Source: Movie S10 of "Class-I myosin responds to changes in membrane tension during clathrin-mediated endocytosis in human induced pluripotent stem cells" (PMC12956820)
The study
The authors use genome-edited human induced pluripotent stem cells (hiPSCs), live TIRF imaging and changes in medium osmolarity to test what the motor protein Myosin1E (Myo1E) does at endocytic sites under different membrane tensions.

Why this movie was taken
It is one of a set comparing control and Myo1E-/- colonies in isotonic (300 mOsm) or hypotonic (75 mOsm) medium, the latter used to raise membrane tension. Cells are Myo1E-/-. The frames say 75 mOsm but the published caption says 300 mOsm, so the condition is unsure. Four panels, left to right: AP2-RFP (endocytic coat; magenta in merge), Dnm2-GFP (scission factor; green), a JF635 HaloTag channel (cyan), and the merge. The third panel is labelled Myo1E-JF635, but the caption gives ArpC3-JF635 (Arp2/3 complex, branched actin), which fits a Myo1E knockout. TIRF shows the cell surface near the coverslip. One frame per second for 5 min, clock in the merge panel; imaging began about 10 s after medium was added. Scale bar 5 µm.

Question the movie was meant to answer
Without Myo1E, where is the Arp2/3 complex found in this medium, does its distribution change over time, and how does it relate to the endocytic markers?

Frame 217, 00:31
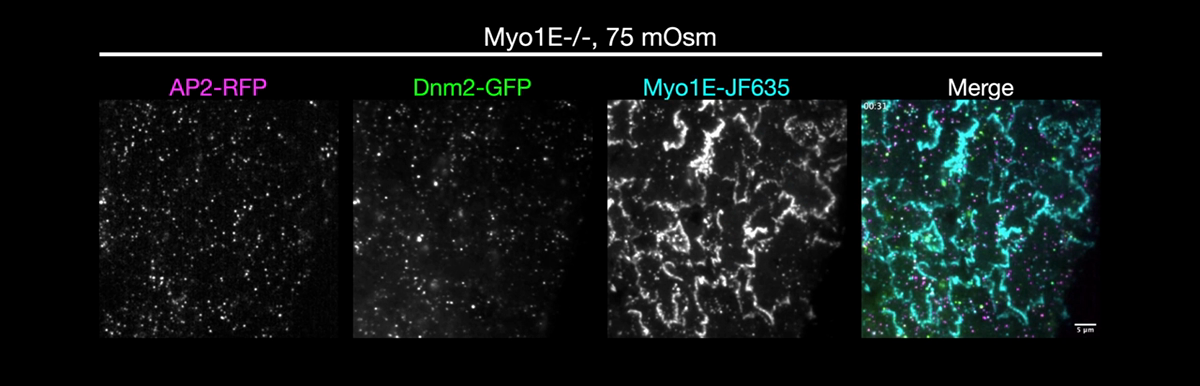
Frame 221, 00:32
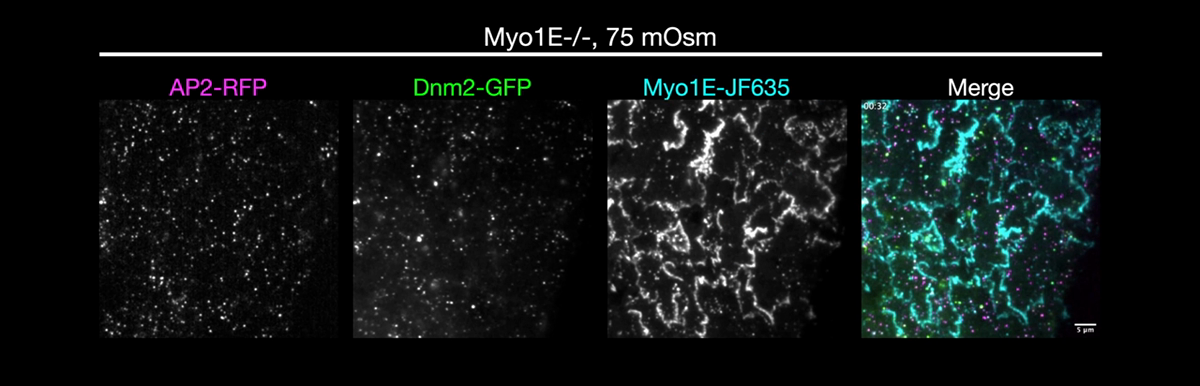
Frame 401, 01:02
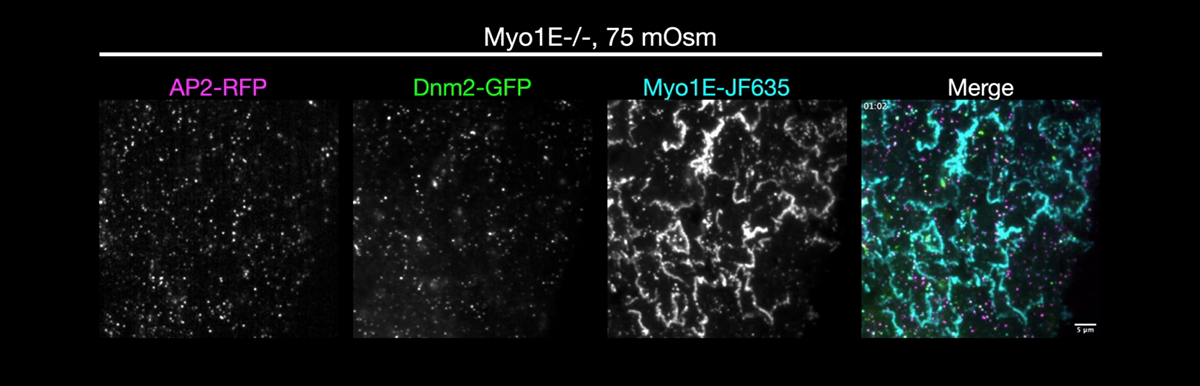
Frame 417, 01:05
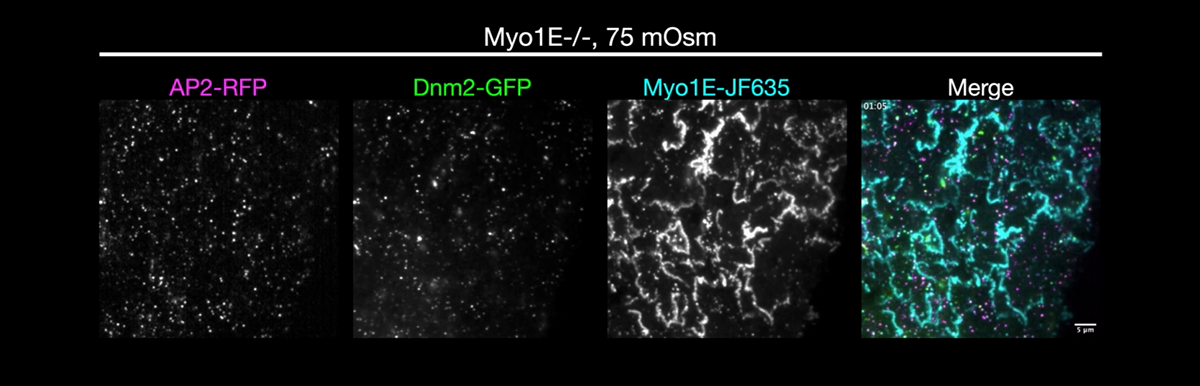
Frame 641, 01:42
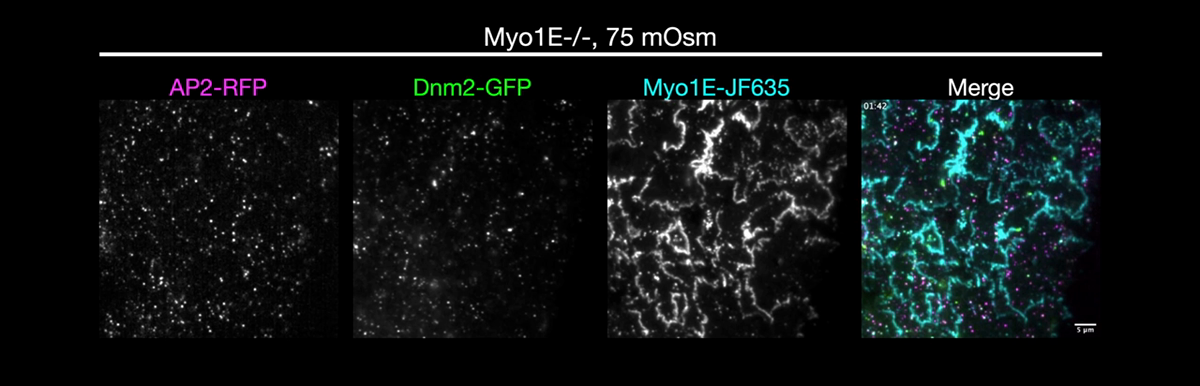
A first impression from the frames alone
Stalled coats do not gather Arp2/3; its excess at pits shrinks as turnover stops. Seen: by the notes' counts, Arp2/3 puncta lie on 38% of AP2 and dynamin-2 sites at 00:30 against 23% by chance, and on 20% against 16% at 04:30. Established: in other cells, tense membrane increases the need for branched actin at pits. Inference: the stalled coats lack the actin response that tension should call for, as expected if Myo1E helps recruit or hold Arp2/3 there. Falling Arp2/3 signal, or fewer late-stage pits among stalled coats, could give the same result.

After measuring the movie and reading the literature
Late fall in Arp2/3 at knockout endocytic pits
In the one published movie of swollen cells lacking Myosin1E, the share of dynamin-rich endocytic pits carrying the actin-branching complex Arp2/3 falls from 36% to 16% in five minutes, mostly among short-staying rather than long-stalled pits, but an untreated knockout movie shows a smaller version, so the cause is open.

Tense membrane is expected to make endocytic pits add branched actin. The first reader saw, in swollen Myo1E-knockout cells, that Arp2/3 overlap with AP2 and dynamin-2 sites shrank over five minutes, and inferred that stalled coats lack the actin response.

Limits first. There is one knockout 75 mOsm movie, no rescue and no tension measurement, and its fall cannot be separated statistically from a smaller fall in an untreated knockout movie, S3 (difference -0.09, CI -0.24 to +0.05). Cause is therefore untested.

The shrinkage itself is there. With panels registered and ribbons masked, Arp2/3 puncta sit on 32% of double-positive sites early and 12% late, over a steady 5% by chance; AP2 sites without dynamin do not fall. For the top 35% of coats by dynamin, excess goes from 0.31 to 0.11, and fixing spatial weights does not remove it. Early frames degraded to about late levels keep 0.31, so dimming is not enough.

On-frame titles show S11 is control at 75 mOsm and S9 knockout at 300, the reverse of the captions. Control 75, control 300 and knockout 300 are flat, as is untreated control S2. A fall appears in 1 of 5 other movies, S3. The genotype by osmolarity interaction is -0.28 using S9, but -0.14 with a CI including zero using S3.

Two parts of the title fail or narrow. Turnover does not stop: 60 s survival rises only from 0.66 to 0.73, with births and deaths continuing. The fall is also mainly in short-stay coats, 0.414 to 0.138 (119 and 91 tracks), while 22 dynamin-rich coats followed through both windows go 0.233 to 0.251 and 66 coats of any dynamin level 0.149 to 0.159. Against this, dynamin-positive frames of long tracks drop from 0.25 to 0.17 at the end, so some loss at stalled coats is not excluded. Per site rather than per frame the fall is mild, 33% to 25%, and short tracks decline somewhat even in control S11.

The central reading, that knockout pits fail to raise Arp2/3 under high tension, is the paper's own: ArpC3-positive sites drop from 246 to 182 while controls rise from 242 to 458, and Fig. 5D plots the intensity gap. Figs. 2-5 and S2-S4 give no time course of ArpC3 at pits after shock. Beyond it, the nearest opened paper reports ArpC3 at stalled pits in the same cell type.

What remains new is a decline in time in one colony. The deciding test is ArpC3 at dynamin peaks against time across the authors' six movies per condition, with Myo1E rescue.

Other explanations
1. Drift common to knockout cells, or colony-to-colony fluctuation, without shock: for, S3 falls by 0.10 with the same pattern (short-stay 0.418 to 0.210, CI -0.32 to -0.09) and the S10-S3 difference includes zero, and ArpC3+ site counts vary widely between knockout movies (Fig. S2G); against, S9 (knockout 300) does not fall. 0.45.
2. Dimming or threshold loss: against, degraded early frames keep 0.31 and S11 dims alike without falling. 0.05.
3. Weak Dnm2 sites counted as positive late: against, top 35% and top 15% both fall. 0.05.
4. Coats collecting in an Arp2/3-poor cell: against, spatially weighted change -0.20. 0.03.
5. Fewer late-stage pits among the sites (change of site stage): for, long-stay share rises 0.36 to 0.66; but it rises in S11 too (0.40 to 0.60) without an overall fall, and within short-stay tracks Arp2/3 still drops threefold, so it is a contributor, not enough alone. 0.35 as contributor, overlapping 1 and the main account.
6. Volume recovery easing tension: tension not measured; S11 under the same shock stays flat. 0.1.

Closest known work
PMC12956820 (source, opened) is the nearest: same genotype, shock and conclusion. Left as new: only the decline within the movie and its concentration in short-stay pits, both n=1. 
PMC9217951 (opened, passages) is the nearest other paper: same cell type, ArpC3 gathers at stalled CME sites, about 30% complete without it; no Myo1E knockout or shock in the passages read. 
PMC7041948 (opened by keyword, a check, only legends returned; abstract: about 200 Arp2/3 per site and load adaptation in a model). 
Abstract only, not opened: PMC3924242 (mitotic CME stops through an unmet actin need under high tension), PMC9045820 (yeast CME adapts within minutes of hypotonic shock), PMC6823378 (myosin VI at pits under tension). 
PMC13099599 (commentary) is not in the open collection.

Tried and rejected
Rejected as causes: channel misregistration, bleaching by simulated degradation, threshold choice, Dnm2 dilution and spatial composition, ribbon overlap by masking with two nulls. 
Rejected as claims: 'turnover stops'; 'stalled coats lose Arp2/3' (66 paired coats; 22 paired), though the frame-weighted persistent class falls to 0.171 at the end and the paired CI is wide. The paired test can detect change: it finds gains in S11 (0.058 to 0.220, p=0.002) and S3 (0.112 to 0.254, p=0.02). A gain in controls only is therefore also rejected as a Myo1E-specific sign. 
My first wording, that the fall is mainly a change of membership, is narrowed: short-stay coats themselves become Arp2/3-poor. Short tracks also decline in control S11 by one measure (Dnm2+ short 0.415 to 0.248; short-stay 0.396 to 0.277, CI -0.26 to +0.03). Departure events are few and not validated as scission.

